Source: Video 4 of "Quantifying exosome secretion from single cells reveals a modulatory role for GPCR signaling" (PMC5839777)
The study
Exosomes are small vesicles formed inside multivesicular bodies (MVBs) and released if an MVB fuses with the plasma membrane. The authors build optical reporters of this step, film them in single living cultured cells, and test what controls it.

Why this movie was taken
It extends the basic description of the reporter from HeLa cells to a nontransformed cell type, adipose-derived human mesenchymal stem cells. The cells express CD63-pHluorin: the tetraspanin CD63 with a pH-sensitive GFP in its first extracellular loop, dim in acidic compartments and bright at neutral pH. Some reporter also sits on the cell surface. Single greyscale panel, TIRF microscopy, which favours signal at or near the membrane facing the coverslip; room temperature. No stimulus is mentioned. 301 frames; the general methods give 2 images per second unless noted, but the rate for this file is not stated. No clock, label or scale bar is visible in the frames supplied. Identification rests on the file number.

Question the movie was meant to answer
Does the reporter signal at the cell surface change over time in this cell type and, if so, where, how often and for how long?

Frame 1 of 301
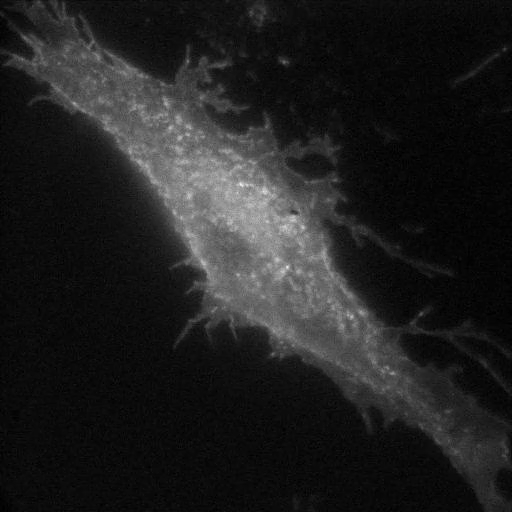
This mesenchymal stem cell carries CD63 in two main pools. One lies in acidic late endosomes and MVBs, on their outer membrane and on the small vesicles budded into their lumen; the other lies on the plasma membrane, kept there by a balance of delivery and endocytosis. Because pHluorin sits in CD63's first extracellular loop, it faces the acidic lumen in an MVB and is quenched. If an MVB fuses with the plasma membrane, protons escape through the pore and the reporter should brighten abruptly at that spot, then fade as CD63 spreads in the membrane, vesicles leave, or the site is retrieved and reacidified. The movie asks whether this happens here without a stimulus.

At the start, the cell is adherent and elongated, and its surface pool already outlines the whole footprint, including thin filopodia or retraction fibres along its edges. Brighter puncta crowd the central body and run toward both ends. They could be CD63-rich membrane patches, endocytic structures near neutral pH, or recently fused MVBs with exosomes still attached; one frame cannot separate these. Most MVBs are probably present but dark, so no fusion can be claimed yet. A sudden new spot against this steady background would be the evidence.

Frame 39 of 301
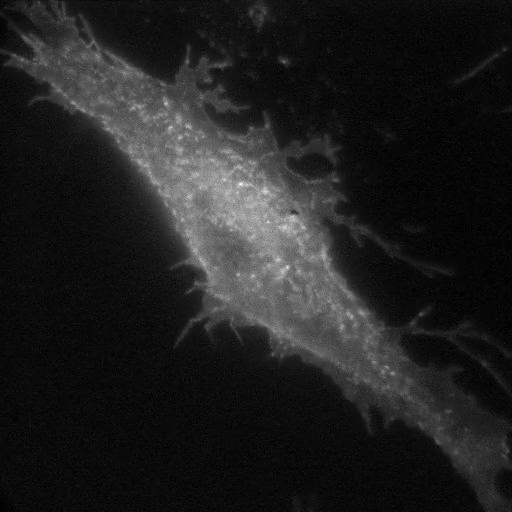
The stem cell holds its surface CD63 steady over this interval, with no convincing MVB fusion. No new spot flares and stays bright above the existing pattern, though a flash of a second or two could have been missed. If this file runs at the usual two images per second, about 19 seconds have passed, so this quiet stretch says only that large, lasting events are not continuous here.

Most of the brighter puncta in the central body and along both arms keep their places, with only small changes in brightness. Freely moving endosomes would probably have wandered further, so many puncta are more likely anchored CD63-rich patches, docked or slow-moving endocytic structures, or older fusion sites with exosomes still attached. Their persistence does not rule out the last.

The cell's outline is unchanged apart from slight bending of fine processes along one edge, so it stays firmly spread, giving a stable background for detecting fusion.

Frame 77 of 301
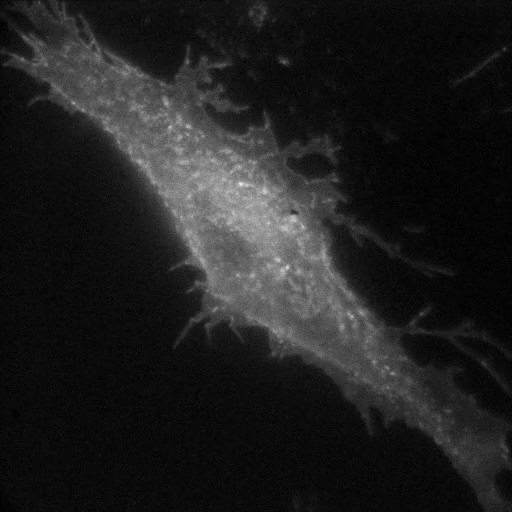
The stem cell makes what is very probably its first MVB fusion of the movie. At the margin of the darker central zone, between it and the cell edge that carries short processes, a spot absent at frame 49 appears at 50 and peaks at 51, about one third brighter than the membrane there. It lies next to a punctum that has been present since the start and is a separate site. A rise within two frames, about one second at the usual two images per second, is what a quenched compartment should do as its acid escapes through a pore. The spot loses half its excess by about frame 59, roughly 4 seconds after the peak, and is still faintly above baseline at 77.

As it dims it widens, while its summed signal stays nearly constant for the first several seconds. That pattern fits CD63 diffusing out of the fusion site into the plasma membrane better than retrieval or an endosome leaving the TIRF layer. Exosomes may have left too, but single vesicles are not resolved, and a CD63-rich lysosome opening at the surface would look much the same.

A second, weaker flash follows in a small dim patch beside the brightest zone. It rises over frames 66 to 67 and loses half its excess by about 70, leaving a faint trace, so it is a probable smaller or faster fusion. Elsewhere the persistent puncta hold their places.

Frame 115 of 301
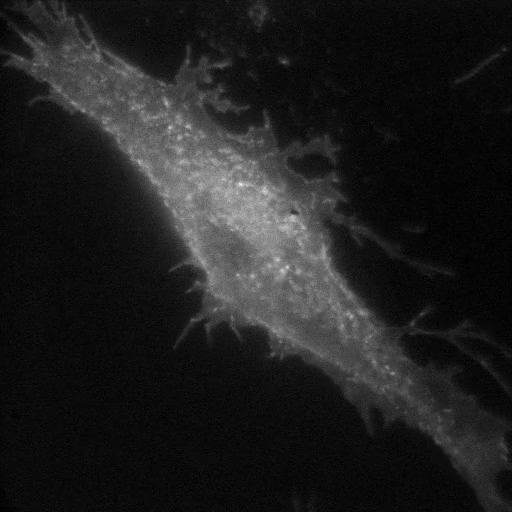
The stem cell shows no new MVB fusion in this interval while the earlier fusion site finishes clearing. The site beside the darker central zone returns to its starting level by about frame 98, so its excess stayed measurable for roughly 24 seconds at the usual two images per second. Because it had been widening as it faded, the delivered CD63 has most likely merged into the general surface pool, which is too large to brighten visibly from one event.

A compact punctum between the brightest zone and the signal beside the small dark gap looks prominent near frames 83 to 90, but it is not new. It has been there since the start, brightens slowly over tens of seconds, peaks near frame 83 and sinks back by 115. A pore opening should be abrupt, so a near-neutral endosome settling closer to the membrane, or CD63 slowly gathering in a patch, is a better guess.

Near one end of the cell, another punctum brightens over about frames 75 to 87 and vanishes between 87 and 88. Slow rise and sudden loss is the reverse of a fusion, and fits an endosome that approaches the membrane and then leaves the TIRF layer or is abruptly acidified. The other puncta and the outline persist.

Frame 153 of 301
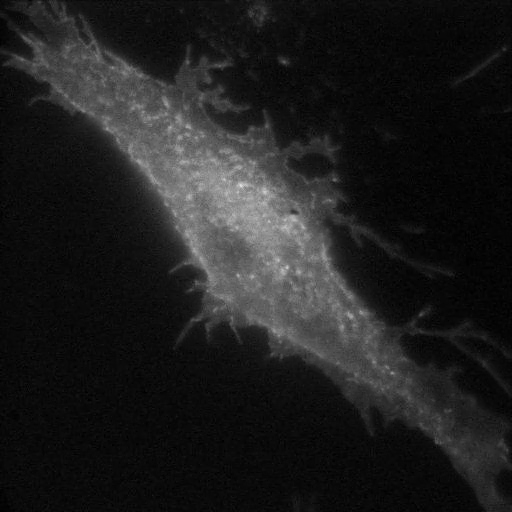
The stem cell goes through a quiet stretch: no site brightens abruptly and then decays as expected of MVB fusion, and the two earlier flash sites stay at baseline. After about 76 seconds, at the usual two images per second, the record is one clear probable fusion and one weaker, shorter one, so delivery is intermittent and one quiet interval does not mean that secretion has stopped.

The main change is inside the bright cluster beside the darker central zone. From about frame 125 to 130 one of its puncta extends toward a spot a short distance away; that spot then stays brighter while the original punctum loses roughly a tenth of its relative intensity by 153. Signal passing between neighbouring positions in this way suggests a tubulating or slowly moving near-neutral endosome, though two endosomes changing height independently could look alike. It is not a flash, since the gain is sustained and a neighbour loses as it appears.

The signal beside the small dark gap keeps the same brightness relative to the rest of the cell, so nothing indicates cargo loss there. The puncta along both arms and the attached processes persist.

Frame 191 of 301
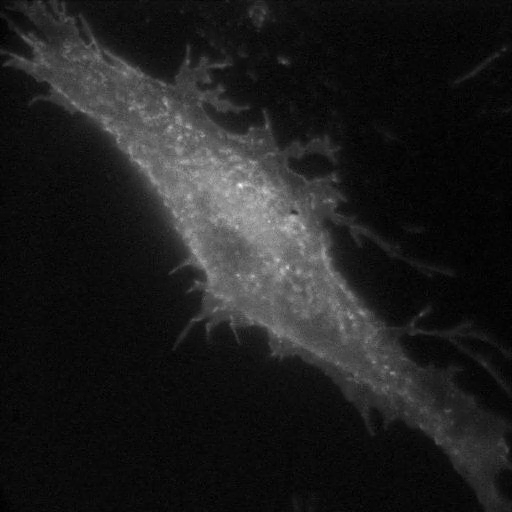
The stem cell again shows no MVB fusion in this interval, so its surface CD63 stays near balance. The clearest change is slow: a punctum present since the start in the brightest part of the central body goes on standing out more, a gradual rise that was already under way before frame 153 and adds about 7% to its brightness relative to the cell by 191. It remains compact and becomes the most conspicuous signal in that region.

A fusion pore exposes its reporter within a second or so, so a rise spread over tens of seconds argues against a quenched MVB opening. CD63 gathering into a local membrane cluster, or a near-neutral endosome settling closer to the coverslip, fits better. Photobleaching cannot produce it, because the cell as a whole dims slightly over the same period.

The signal beside the small dark gap is unchanged, and consists of puncta around a slightly dimmer centre; its stability suggests a held structure, perhaps grouped endosomes or a fold of membrane. The cluster beside the darker zone and the puncta along both arms persist. At the usual two images per second, about 95 seconds have given one clear and one weaker probable fusion, both in the first half of that time.

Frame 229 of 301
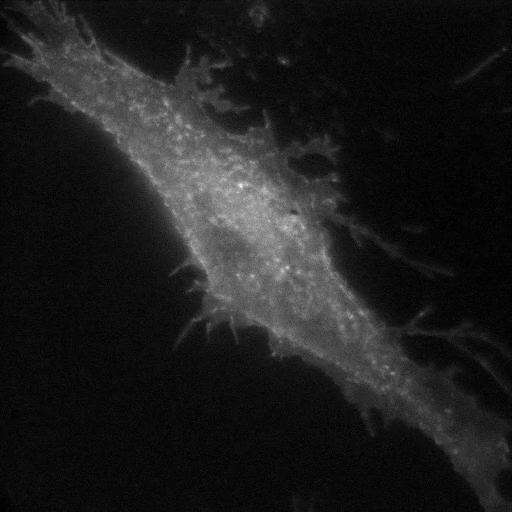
The stem cell makes a second clear probable MVB fusion, on the same side of the darker central zone as the first and only a short distance from it. The site is dark at frame 204, begins to brighten at 205 and peaks at 206, about 40% above the membrane around it, just beside a punctum that has been there throughout. It loses half its excess by about frame 219, roughly 6 to 7 seconds at the usual two images per second, and by 229 keeps about a quarter.

Its width roughly doubles during the fade while its summed signal hardly changes. CD63 is therefore spreading laterally into the plasma membrane from a point source, which an endosome drifting in and out of the TIRF layer would not do. This mainly reports the limiting membrane of the compartment merging with the cell surface; exosomes leaving or staying cannot be told apart from it.

A weaker spot appears abruptly at frame 213 near the signal beside the small dark gap and fades over several seconds. It shifts slightly and does not clearly spread at first, so a small fusion and an arriving carrier are both possible. Separately, a faint punctum comes into view near the brightest zone at about frame 213 and creeps toward the bright cluster, as a moving endosome would. The sharpened central punctum stays at its raised level.

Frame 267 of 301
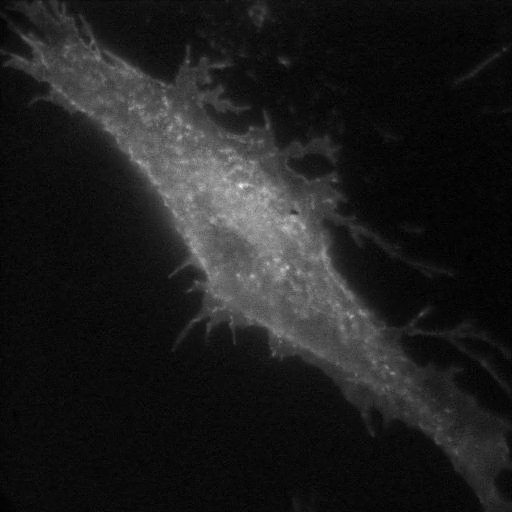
The stem cell makes a third clear probable MVB fusion, and this one behaves differently. A spot absent at frame 229 is bright at 230, about 30% above its surroundings, at the same margin of the darker central zone and closer to the cell edge that carries short processes. All three clear sites now lie within about a fifth of the cell's width of one another, which hints at a preferred release area, though three events are too few to show it.

Its signal declines slowly, losing half only by about frame 262, some 16 seconds at the usual two images per second, and it stays compact, without the widening seen at the first two. CD63 is therefore lost in place and not spread visibly into the membrane. Exosomes held at the site and leaving one by one would do this, as would a narrow or partly closed pore with gradual reacidification; the movie cannot separate them. A fusion that keeps its CD63 together fits the one-frame rise better than an endosome drifting into view. The second site fades almost to baseline by about frame 250.

The creeping punctum near the brightest zone pauses, then from about frame 254 resumes toward the bright cluster, probably a transported endosome. The sharpened central punctum keeps its brightness, and the short extension beside it was already present at the start.

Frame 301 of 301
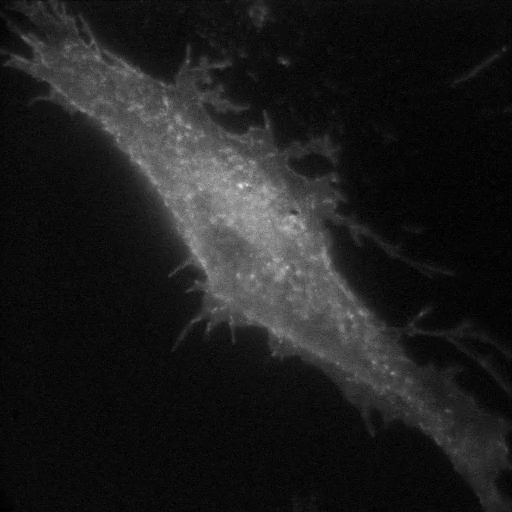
The stem cell ends the movie without another clear MVB fusion, while its third fusion site is still clearing. That spot keeps about a third of its initial excess near the final frame, 35 seconds after it appeared if the rate is two images per second, and remains compact. Persistence in one place suggests exosomes or CD63-rich membrane still held at the site; the first two sites spread and returned close to baseline sooner.

The creeping punctum completes its path from the brightest zone to the margin of the bright cluster, where it is briefly more distinct at about frames 291 to 294. It covered about a sixth of the cell's width in some 40 seconds, with pauses, and its brightening at the end of a continuous track is probably endosome movement toward the membrane and not a new delivery.

The signal beside the small dark gap still forms puncta around a dimmer centre, as it has throughout, and the sharpened central punctum stays raised. The cell remains spread, with some edge processes pivoting slowly about their bases.

Across roughly 150 seconds, the cell made three clear probable fusions, one weaker short flash and one doubtful one, without a stimulus being mentioned. That is about one clear event per minute in this cell, with durations from several seconds to more than half a minute.

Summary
This mesenchymal stem cell keeps CD63 on its plasma membrane and probably in acidic MVBs, where pHluorin is quenched and unseen. Times here assume two images per second. Three abrupt flashes fit MVB fusion: frames 50 to 51 (about 25 seconds), 205 to 206 (about 102 seconds) and 230 (about 115 seconds). Each rises within one or two frames, to 30 to 45% above the surrounding membrane, at the margin of the darker central zone, and then fades. The first two widen as they dim while their summed signal stays nearly constant for several seconds, so CD63 is spreading into the plasma membrane. The third stays compact and fades more slowly. A shorter, weaker flash at frames 66 to 70 is probably also a fusion; another weak spot at frame 213 is doubtful.

The rest of the surface pool changes little beyond a slow overall dimming of about 9%, probably bleaching. Most puncta hold their places. One in the brightest region brightens gradually from about frame 100 to 200 and stays so, and one creeps from that region to the bright cluster, both more like endosomes or CD63 clusters than fusions.

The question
Yes, the surface signal changes over time, in local flashes. Where: the three clear sites lie within about a fifth of the cell's width of one another, beside the darker central zone; the weaker ones lie in and beside the brightest zone. How often: three clear events in about 150 seconds, or about one per minute, and somewhat more if the weak ones count. How long: the clear flashes lose half their excess in about 4, 7 and 16 seconds, and remain detectable for about 24 seconds, roughly 30 seconds and more than 35 seconds. The weaker flash at frame 66 halves in about 2 seconds. One cell gives no reliable average. The flashes show acidic CD63 compartments opening at the surface; in earlier work such flashes were matched to MVB fusion by electron microscopy (PMC7190671), but individual exosomes are not resolved here and lysosome fusion is not excluded.

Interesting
1. Fusion has two outcomes: spreading at the first two sites, compact slow loss at the third. The difference in width is clear; its cause is not. Exosomes may be retained at the third site, or its pore may be narrow or reclose. Brief acidification of the medium would dim any reporter still open to the outside, and a pH-insensitive second tag on CD63 would separate reacidification from cargo loss.

2. The clear fusions gather at one margin of the darker zone, which is probably the area under the nucleus. Three events could fall together by chance. Longer recordings with nuclear and microtubule markers would test for a preferred release area.

3. CD63-bearing material lies on the coverslip beyond the cell, including a straight, apparently detached fibre that persists from frame 1 to 301. It may be membrane left by retraction, deposited vesicles or a neighbour's process. Its persistence is clear, its origin uncertain. Film earlier migration with a membrane dye, then use electron microscopy on the same site.

